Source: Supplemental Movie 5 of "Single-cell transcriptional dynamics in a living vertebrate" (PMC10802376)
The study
The authors set up MS2-MCP labelling of nascent RNA in stable transgenic zebrafish, with light sheet microscopy and automated image analysis, to measure transcription of the segmentation clock gene her1 in single cells of living embryos.

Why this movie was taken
It gives a tissue-scale view of the reporter. Embryos carry her1-MS2, MCP-mNeonGreen (binds MS2 loops in new RNA, giving a spot at the transcription site) and h2b-mScarlet (nuclei). Single panel: a rotating 3D rendering of the presomitic mesoderm and tailbud region, after a title card. Nuclei are gray; the colours are computed, not raw fluorescence: a nucleus is false-coloured by its MS2 spot intensity (bar 0.0 to 0.3, blue low, yellow high; units not printed). Stacks were taken every 1 min for 3 h at 28 °C; about 10% of time points were lost to a hardware fault and removed. The clock counts from the start of imaging, about the 15-somite stage. Scale bar 100 µm. No perturbation.

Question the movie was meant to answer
Where in the tissue, and when, do nuclei show her1 transcription signal, and does this pattern change over time?

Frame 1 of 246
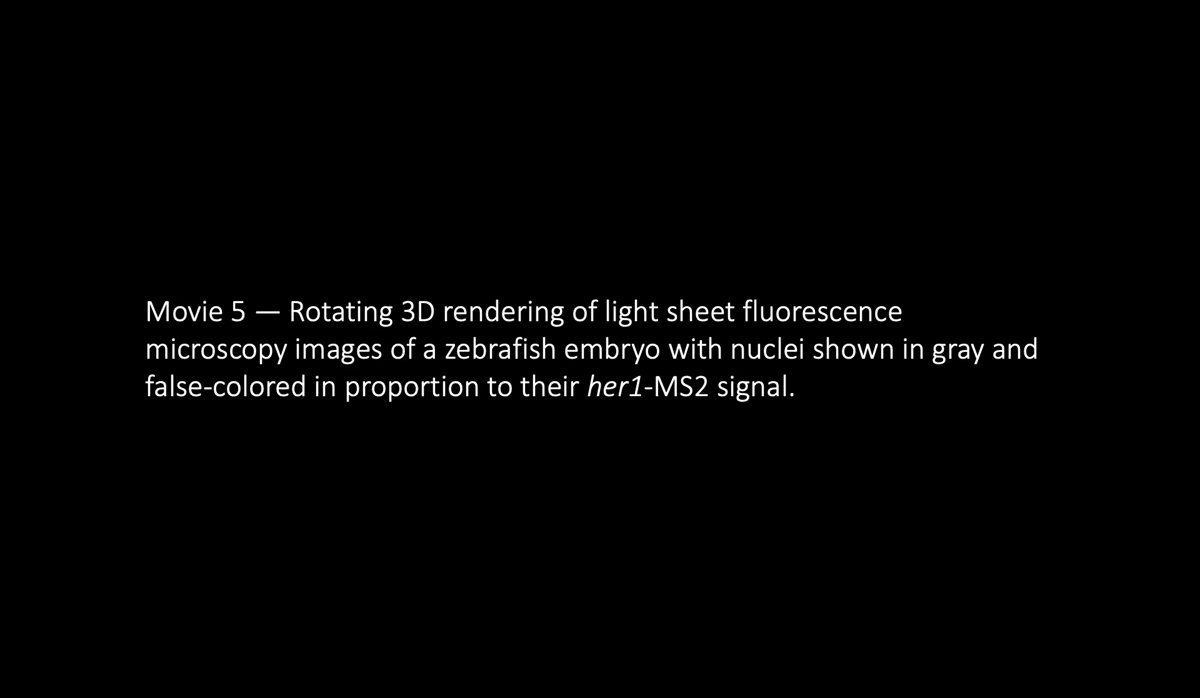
The presomitic mesoderm is the unsegmented tissue flanking the notochord at the tail end of the zebrafish embryo. Progenitors in the tailbud feed its posterior end, while somites bud off in pairs from its anterior end, about every 30 minutes at 28 °C. From other work, each cell carries an oscillator: her1 and her7 are transcribed, their proteins return to the nucleus after a delay and repress their own genes, and transcription resumes once those short-lived proteins and mRNAs decay. Delta-Notch signalling keeps neighbours in step, and cells slow their cycling as they are displaced anteriorly, so expression sweeps toward the head as waves.

In this embryo, MCP-mNeonGreen binds MS2 loops in nascent her1 RNA, so a spot reports transcription under way at the gene, ahead of mRNA or protein accumulation. Mapping spot intensity onto h2b-mScarlet nuclei should show which cells are transcribing, and whether activity moves as coherent waves or scattered bursts. Three hours should span roughly six cycles.

The embryo's state cannot be read yet, because this frame is only a title card. Imaging starts near the 15-somite stage, when the clock should already be running; its phase at the start remains unknown.

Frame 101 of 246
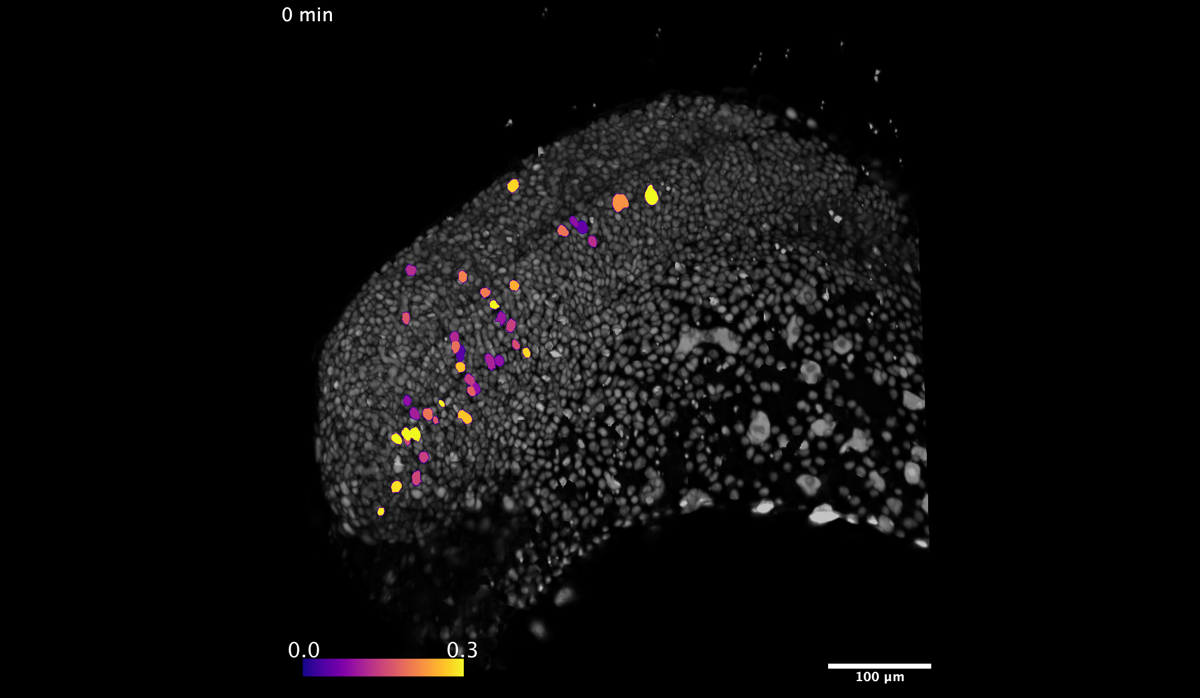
At the start of imaging, her1 is being transcribed in only a few dozen of the many nuclei in the posterior body. These active cells run as an irregular swath through the tissue near the rounded tailbud end, some lined up in short rows, with a smaller group further toward the head. Most nuclei carry no reported MS2 spot: presomitic cells among them are probably in the repressed part of their cycle, while neural, notochord and surface cells would not be expected to express her1. The large nuclei over the yolk, probably yolk syncytial or surface-layer cells, are also silent.

Adjacent active nuclei range from weak to strong signal, so neighbours are not equally active. Bursty initiation or small phase differences could explain this, although the 3D projection also overlays cells at different depths. The clock still reads 0 min, so this is a single snapshot: the rows suggest local coordination, but it cannot show a travelling wave.

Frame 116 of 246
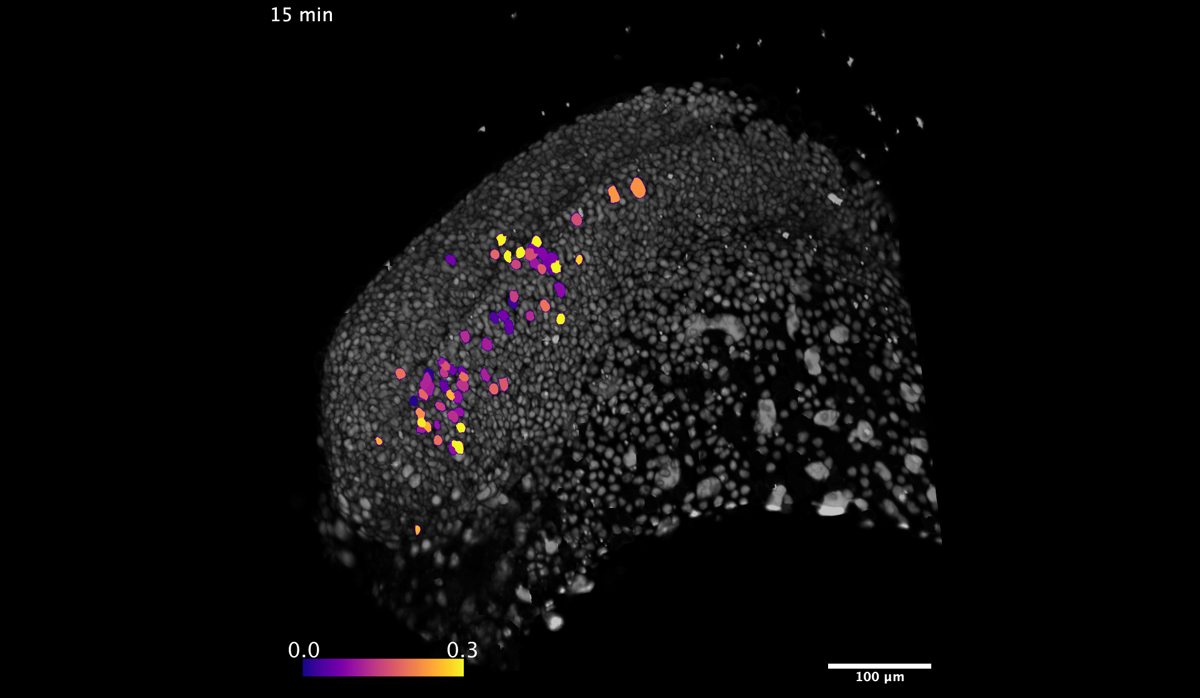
Her1 transcription now behaves as a travelling wave. Over the first 8 to 10 minutes, active nuclei become sparser near the tailbud while a dense group builds further toward the head in the presomitic mesoderm. The surrounding nuclei move much less than this zone does, so successive cells are switching the gene on and off rather than carrying the signal forward.

By 12 minutes only scattered posterior nuclei transcribe. By 15 minutes a compact group there has switched on while the anterior group persists, giving two active zones. This probably marks the next cycle, begun as Her1/Her7 repression lifts in the posterior cells; a repeat is needed to measure the period.

Strong and weak nuclei stay intermixed within each zone, so the wave is coherent across the tissue but uneven from cell to cell, as bursty initiation would produce. One large nucleus furthest toward the head stays marked nearly throughout, unlike the wave, and may be a segmentation or background artefact.

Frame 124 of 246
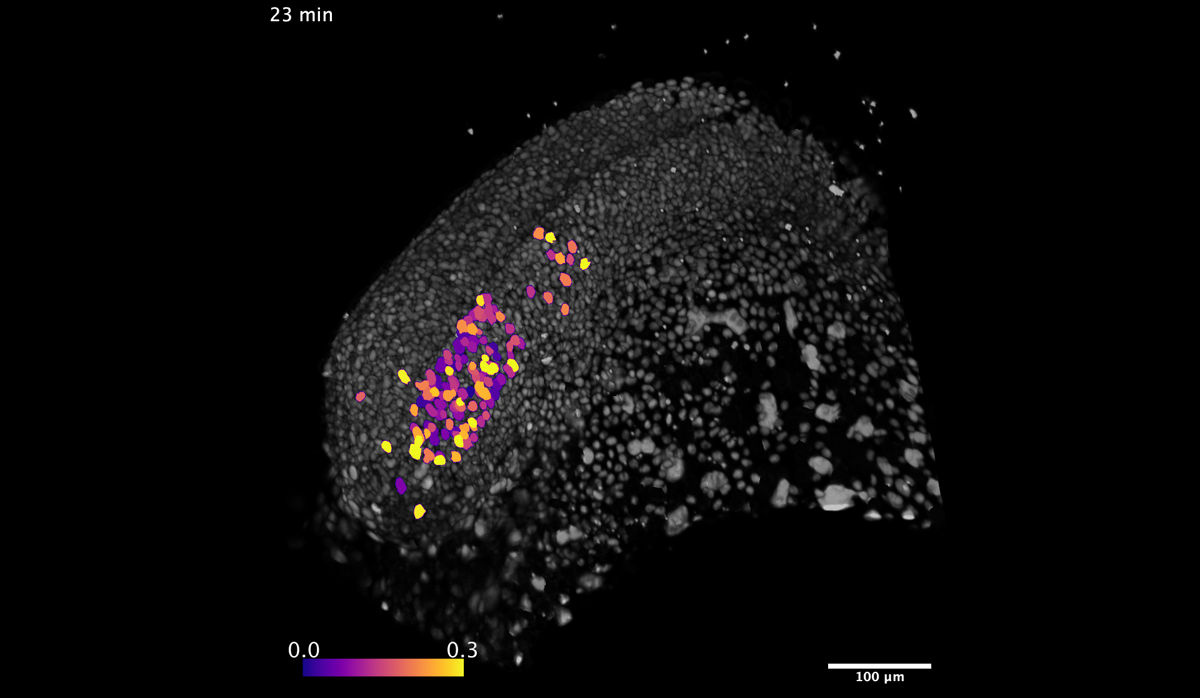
The posterior cells have now entered a broad, nearly synchronous pulse of her1 transcription. The compact group at 15 min grows to roughly 80 active nuclei by 23 min. Its headward edge advances about 60 µm in the first 4 to 5 min, then holds while nuclei fill in behind it. Nuclei move no more than about 1 µm per minute, so new cells are being recruited. Such fast spread fits small phase differences between neighbouring posterior oscillators, probably as repression lifts almost together; Delta-Notch coupling could help align them, though this movie does not test it.

Meanwhile the previous wave narrows further toward the head, thinning to about ten nuclei in a stripe that is still active, and the weakly active cells between the two zones fall silent. The rear of the new zone has not yet shut off, so cells stay active for at least several minutes.

The persistent large nucleus noted earlier and its neighbour lose signal in the same minute, between 20 and 21 min; whether transcription stopped there or an artefact dropped out is unclear.

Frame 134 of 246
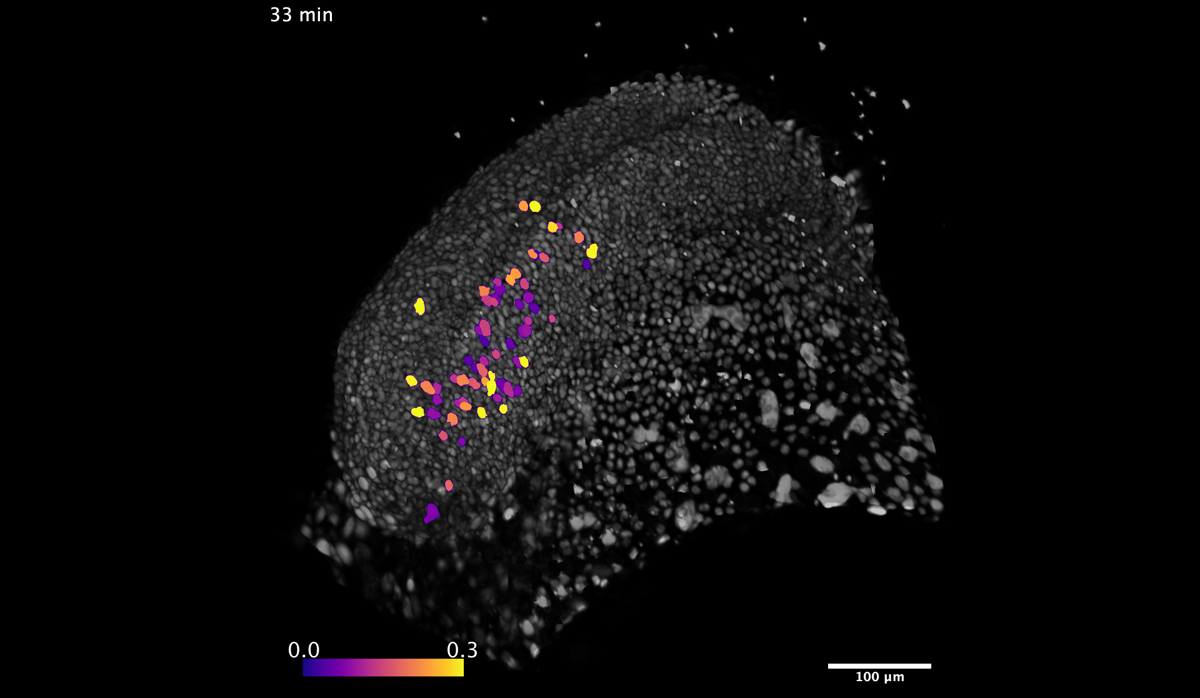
The posterior cells are now switching her1 off, and the active zone shifts toward the head as they do. The pulse stays dense until about 29 min, then thins to roughly 55 active nuclei by 33 min. Strong spots line the rear of the zone until about 31 min, yet the rear then clears most completely: its signal halves by 31–32 min, a few minutes before the headward part, leaving only a couple of active nuclei near the tailbud end. Scattered cells at the headward edge turn on meanwhile and narrow the gap to the anterior stripe. This modest tail-first shutdown fits accumulating Her1/Her7 repressing transcription earliest where the cycle began, although neither protein is imaged here.

Strong spots persist beside silent nuclei, so cells drop out individually rather than all dimming together. Repression may reach its threshold at different times, or bursts may simply become rarer.

The anterior stripe persists, with about eight to ten nuclei active throughout, consistent with slower anterior cycling. The bright isolated nuclei outside the zone are of uncertain identity and could be segmentation errors.

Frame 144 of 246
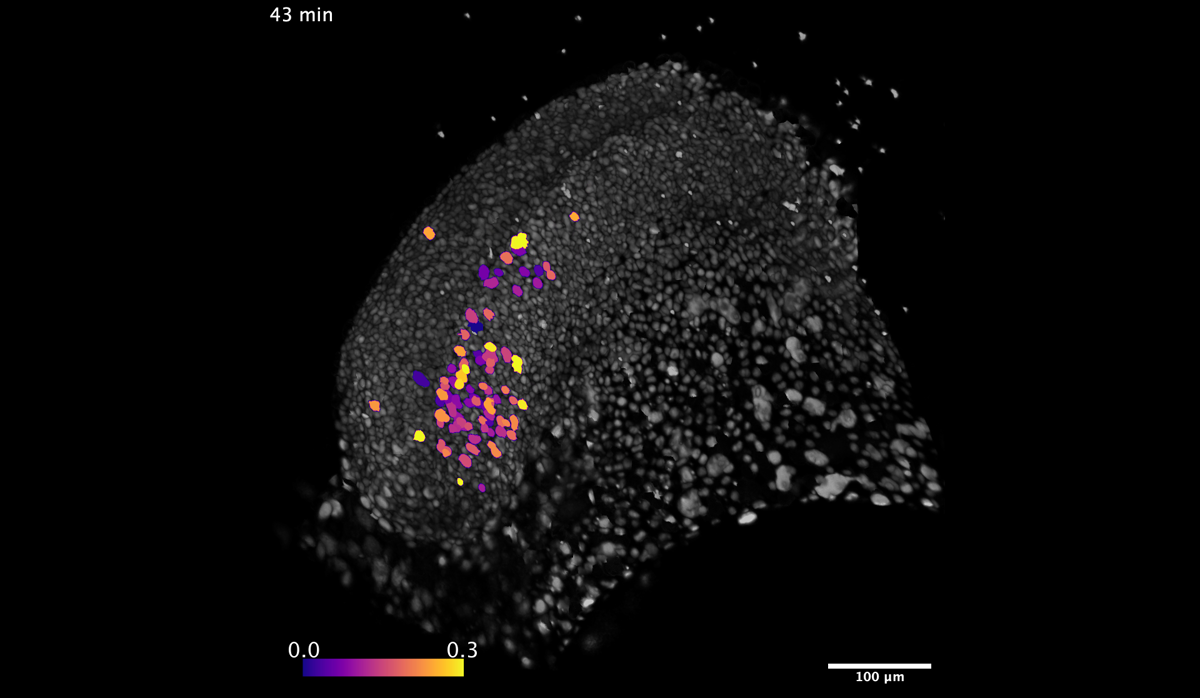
The posterior cells have begun another cycle, giving a first measure of the clock's period in this embryo. her1 transcription dwindles until 40 min, when only about a dozen scattered posterior nuclei remain active. Posterior nuclei then switch on together, forming a dense group of roughly 50 by 43 min. The comparable group appeared at about 15 min, so the cycle lasts 27 to 28 min on the movie's clock. The nuclei jump unusually far into the 25, 38 and 41 min frames, where lost time points were probably cut out, so the true period is nearer 30 min, as known for this clock (PMC5989725).

Onset takes about 3 to 4 min, whereas shutdown took over 10. Rapid recruitment suggests many cells are released from repression almost together; the slower decline probably reflects cells reaching effective Her1/Her7 levels at different times.

The old anterior stripe finally ends, reduced to a couple of weak nuclei by 38 min. The pulse that began posteriorly at 15 min has narrowed and travelled headward, leaving about a dozen active nuclei as the new anterior zone. With a thin trail of active cells between the zones, the two-zone pattern returns one cycle later, as expected if each posterior pulse becomes the next anterior stripe.

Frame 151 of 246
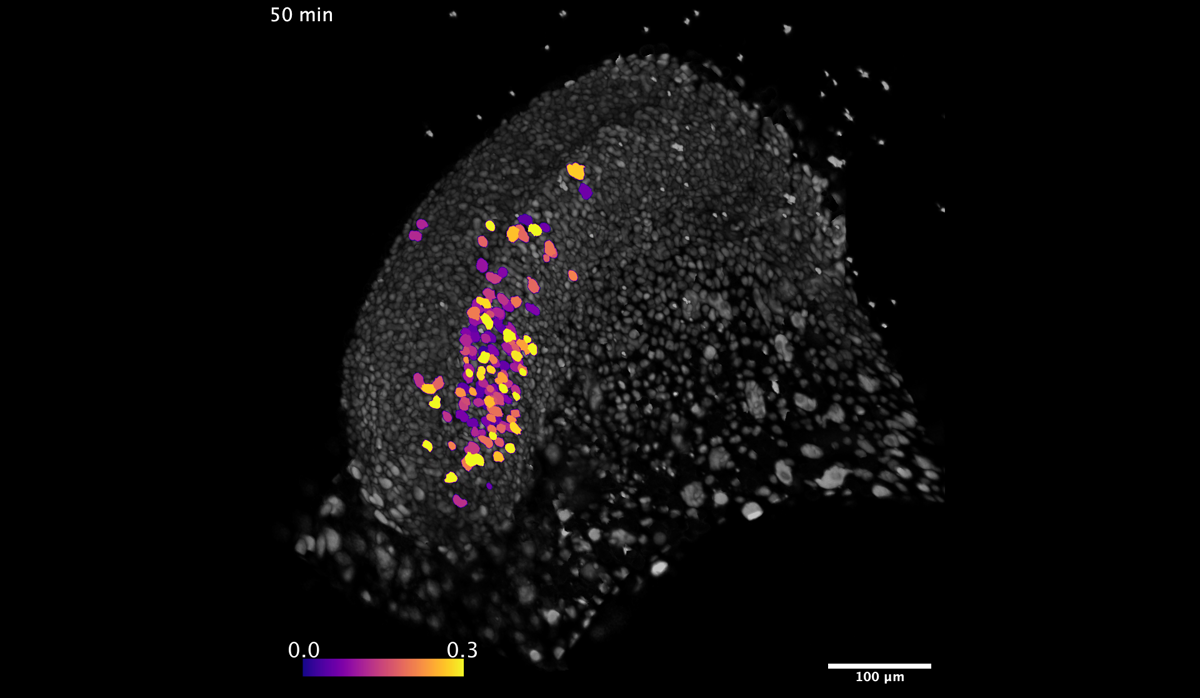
The posterior cells reach the height of their new her1 pulse. Active nuclei in the zone rise from roughly 50 at 43 min to 80 at 44 min and about 90 by 46–47 min, and the zone stays crowded to 50 min. The jump between 43 and 44 min probably hides at least one lost time point, since all the nuclei shift there more than usual, so recruitment is less sudden than it looks. The zone's headward edge advances about 50 µm, mostly early, while nuclei move far less, repeating the fast recruitment of the previous cycle. Many recruits there begin weak, and strong spots appear among them by 50 min, probably as more polymerases load onto each newly active gene.

The zone is slightly narrower and less crowded by 50 min, but its tailward end still holds strong spots, so shutdown has at most begun. If Her1/Her7 protein is accumulating, it has not yet silenced most cells.

The anterior zone persists at about a dozen nuclei, several now strong, so this stripe is not fading. Sparse active cells link it to the posterior pulse. Allowing for lost time, this pulse filled about as fast as the last.

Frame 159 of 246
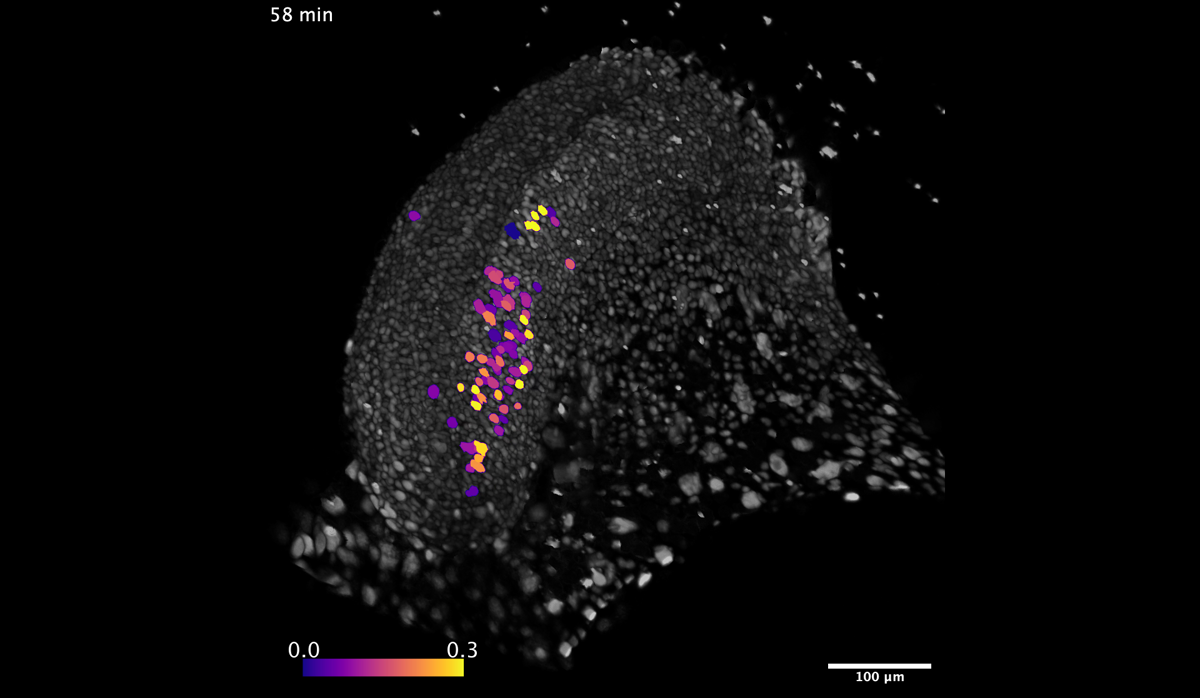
The posterior cells are shutting her1 off again, and the tailward part of the zone clears first. Their pulse is still crowded at 51 min, thins from about 53 min, and falls from over 100 active nuclei to roughly 60 by 58 min. The headward edge barely moves, so the zone's centre shifts toward the head mainly because rear cells drop out. Shutdown again follows crowding by several minutes, as expected if Her1/Her7 takes time to accumulate. Strong spots become fewer, especially in the headward half, where most cells now transcribe weakly; fewer polymerases per gene would explain this.

A small tail-end cluster stays active, strongly in places. At 58 min it is early for a new cycle, expected near 70 min, so these are probably late-repressing cells.

The anterior stripe contracts to about seven nuclei, several strong, and the sparse cells linking the zones mostly fall silent. The gap therefore opens, unlike at the comparable stage of the last cycle, when scattered cells were filling it.

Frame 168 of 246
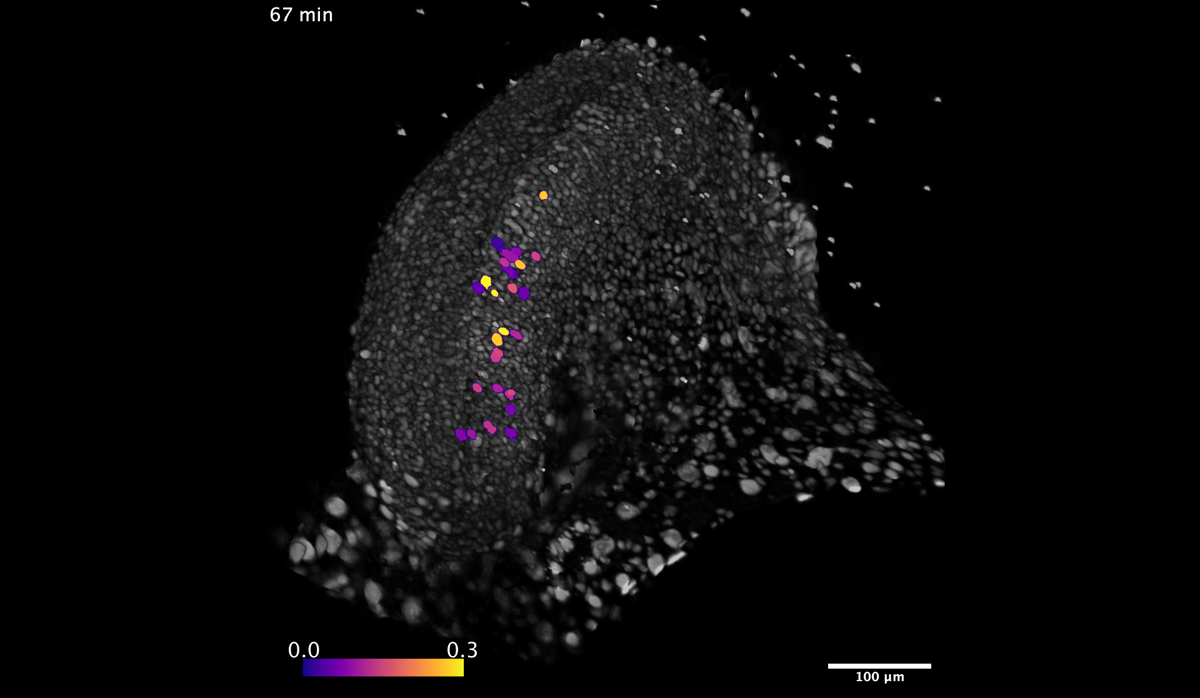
The posterior cells are finishing their shutdown of her1, and the next pulse has not clearly begun. Active nuclei in the main zone fall from roughly 60 to about 30 by 62 min, then level off near 25. The strong tail-end cluster shrinks to one nucleus by 62 min and is silent by 64 min without recruiting neighbours, which supports late repression rather than an early new cycle.

The remaining wave is concentrating headward: the group at its leading end grows from about six nuclei at 64 min to about a dozen at 67 min, while cells behind it thin. These cells are probably becoming the next anterior stripe, as their slower, later cycles leave them transcribing after posterior cells are repressed. The old stripe dwindles to a single strong nucleus, about one cycle after its predecessor faded near 38 min.

A few weakly active posterior nuclei at 67 min could be stragglers or the first cells released from repression; their small increase is within minute-to-minute flicker.

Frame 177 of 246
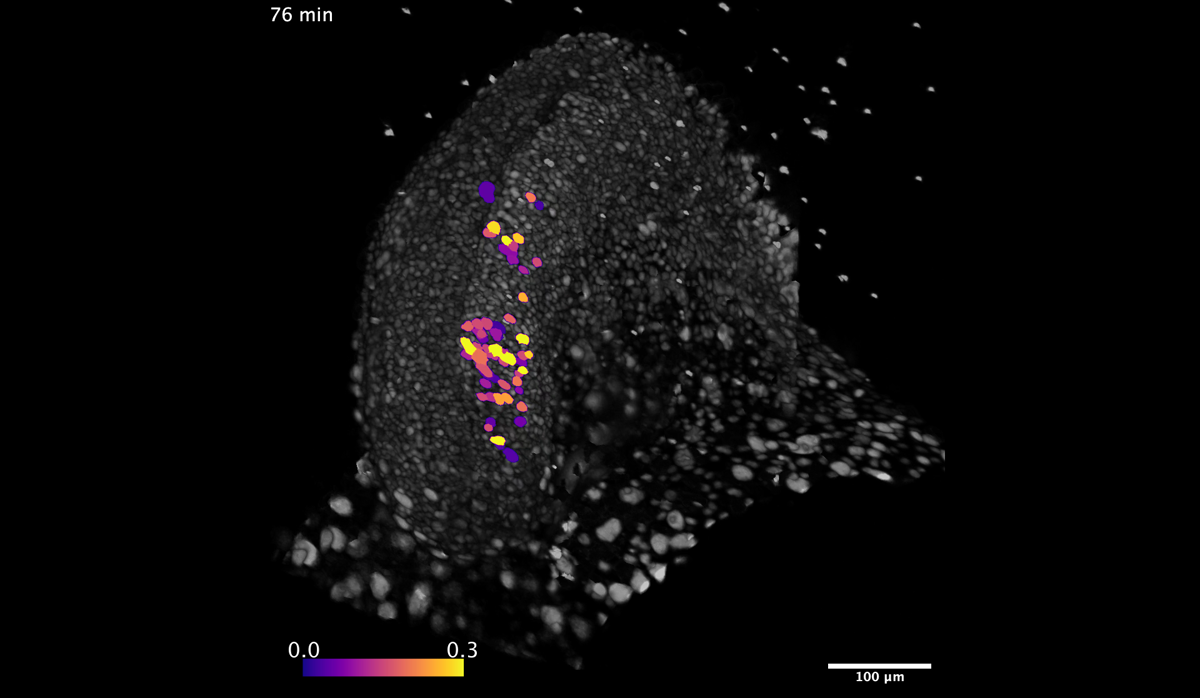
The posterior cells have started a third her1 cycle, so the clock is repeating at a steady pace. Active nuclei accumulate near the tailbud from 68 min and form a dense group of about 50 by 72–74 min. Comparable onsets came near 15 and 42 min, so the interval is again 26–28 min on the movie's clock, or roughly 30 min once the probable lost time points near 44, 55 and 66 min are allowed for. The weak posterior nuclei at 67 min were therefore probably the first cells released from repression rather than stragglers.

This pulse fills in over about 5 min and stays smaller than the previous one, which reached about 90 nuclei. Variable synchrony or reporter bleaching could explain that. Strong spots gather in rows at its headward end, while the rear thins between 74 and 76 min, so tail-first shutdown has probably begun.

Further toward the head, the previous pulse consolidates into the next anterior stripe: the cells behind it fall silent by 70–72 min, while the stripe brightens to nearly 20 nuclei, then shrinks to about ten by 76 min.

